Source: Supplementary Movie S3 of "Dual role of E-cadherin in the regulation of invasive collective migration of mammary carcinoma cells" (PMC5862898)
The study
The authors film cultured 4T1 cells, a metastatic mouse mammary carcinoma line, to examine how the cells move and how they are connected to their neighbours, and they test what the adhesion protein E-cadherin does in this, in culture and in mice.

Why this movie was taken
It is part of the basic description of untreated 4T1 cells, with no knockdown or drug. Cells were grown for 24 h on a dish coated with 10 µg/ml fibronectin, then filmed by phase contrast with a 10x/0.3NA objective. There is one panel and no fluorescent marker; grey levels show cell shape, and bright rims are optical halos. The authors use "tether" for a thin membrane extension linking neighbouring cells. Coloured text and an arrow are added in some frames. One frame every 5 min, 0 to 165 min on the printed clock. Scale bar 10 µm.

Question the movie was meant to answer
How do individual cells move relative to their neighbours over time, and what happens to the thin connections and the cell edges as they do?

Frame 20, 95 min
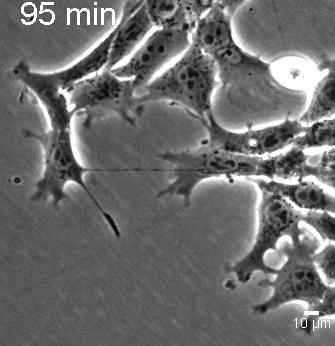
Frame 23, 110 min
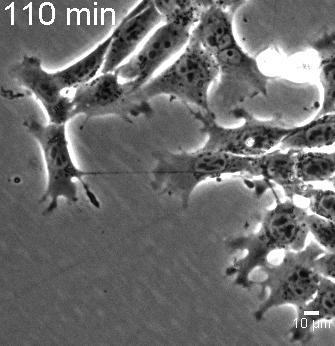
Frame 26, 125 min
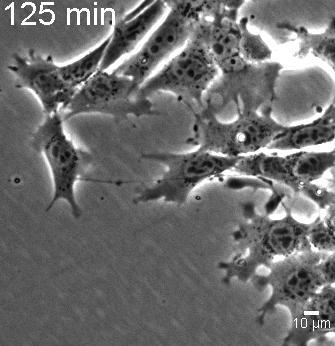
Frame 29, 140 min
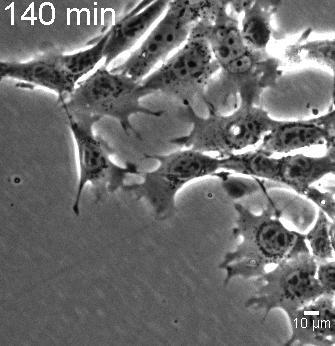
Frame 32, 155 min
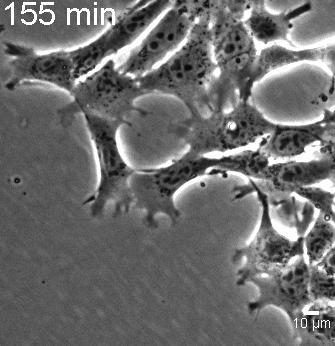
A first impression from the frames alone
A bead leaves the leader's tether base and moves toward the follower just before the leader reverses. Seen: at 115 min the tether base on the leader is a dark-tipped cone. At 120 min the cone is gone and a bead sits on the strand just beyond the leader. At 125 min the bead is farther from the leader, and at 130 min a dark spot lies farther still, near the follower's processes. The steps look similar, very roughly 10 µm per frame by eye, which is more than the follower's body advances over the same time. The leader's tether-facing lamella appears during this sequence, and its body reverses right after. Inference: the follower may be reeling in the strand while the leader pays out membrane, or cytoplasm may be moving from leader to follower. Either would make the tether a moving structure rather than a passive rope. A tension-driven membrane pearl on a slackening tube is the simpler alternative. The spot at 130 min may not be the same bead, and strand continuity at that time is not clear.

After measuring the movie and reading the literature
A bead on a tether after tail retraction
In one film of cancer cells, a dark lump appeared on the thread joining two cells just after the front cell pulled in a side tail, and then sat nearer the rear cell; where it came from and how it moved were not tested.

What the claim needs and does not have comes first: a membrane or cytoplasm label to show where the bead comes from, and frames every few seconds to show that it is one bead. Neither exists here, and the event is a single one on a single tether.

What is seen is modest but real. At 115 min the leader's tether base is a dark two-legged cone. At 120 min a broad swelling sits on the strand just beyond the withdrawn cell edge, and at 125 and 130 min a compact bead sits farther out, with strand on both sides. Contrast is 64-66 grey levels against a background maximum of 9, without drift.

The reported regular motion is not confirmed. Steps are 4.5, 9.3 and 3.3 µm. Allowing for uncertainty in the strand's ends, passive shortening could give up to 6.1 and 3.4 µm in the last two intervals. Only one of two steps exceeds this, and it does so only if the swelling at x=104 becomes the bead at x=118. Another swelling at x=122 is a nearer candidate, and that linking needs no transport.

The first reader missed a preceding event. The leader's side process, with a dark club, shortens from 100 to 110 min and meets the tether base at 115 min. The bead may be a remnant left at that junction. Against this, most of the darkness is lost between cone and swelling, and none of four other sampled movies repeats it. I first took a blob in S5 as a repeat; earlier frames show it as a loose body without a visible thread, so I withdraw it. A second dark-tipped process in S5 shortened and left no bead on a tether, although none lay beside it.

Bead movement is not special to reversal in this film: on a second tether one bead creeps toward a cell while a smaller one on the same strand stays still. That is one bead, and its last step is not tracked. The tether is longest at 105 min, before the bead, and the new lamella is labelled in the frame where the swelling first appears, so a trigger role is not supported.

Fig 2A' of the paper shows this sequence with the swelling unmarked, and Fig 2A plots the tether's length. I opened Figs 1-3, S1, S3 and the blot page; what I read does not discuss beads. The nearest paper opened, PMC11473597, describes swellings at junctions of retraction fibres; PMC7018976 models beads on nanotubes. What remains new is only the setting: one possible case on an intercellular tether.

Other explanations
(Probabilities overlap.)
(a) Swellings on a low-tension strand grow, shrink and merge, with no transport: 55%. For: swellings exist from 80 to 110 min, and alternative linking fits passive shortening. Against: the first swelling lies where the cone was.
(b) Follower reels in strand or leader pays it out: 10%. For: 1 of 2 steps exceeds the passive range. Against: the other does not, and the excess vanishes with other linking.
(c) Cytoplasm or cargo passes from leader to follower: 6%. Entry into the follower was not seen (0 of 1). The paper describes tethers as belonging to one cell and attached to the other by E-cadherin (Fig 3B).
(d) Bead signals or triggers reversal: 3%. Tether is longest at 105 min and the side process is already shortening before the bead; the lamella is labelled in the frame where the swelling first appears.
(e) Debris caught on the strand: 12%. Floating debris is present, and S5 shows a loose blob being captured. Against: the swelling is broad and continuous with the strand at 120 min.

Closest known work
Nearest, opened at passages: PMC11473597 (migrasome review). Same: swellings at junctions or tips of retraction fibres behind a moving cell. Differs: formation over hours, left on the substrate, not on a tether to a neighbour. Left as new: only the setting, 1 event.
- PMC7018976 (opened at passages): theory of beads on nanotubes from membrane heterogeneity and tension; it cites observed pearling. Differs: no merged process, no cell reversal.
- PMC5862898 (source, opened): same event in Fig 2A', bead not discussed.
- PMC2812493 (opened at passages): epithelial bridges that may carry material and cells; much larger.
- PMC9806176 (opened at passages): motor proteins in nanotubes imply transport both ways; no moving-bulge passage found.
- PMC6334941, PMC9950420: openings of abstracts only.

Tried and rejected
- Drift, repeated frames, noise: rejected.
- 130 min spot as part of the follower: rejected; it is on the strand.
- S5 blob as a repeat (my first draft): withdrawn after a check.
- Single figure of 2.3 µm for passive shortening: replaced by a range.
- Linking swellings at 80-110 min: ambiguous (126, 131, 141, then 137 or 156).
- Leader nucleus tracking: unreliable (scores down to 0.51). Threshold follower edge: it jumps with the lamella from x=192 to 159, so not used as the strand's end.
- S8 beads: visible, not trackable.

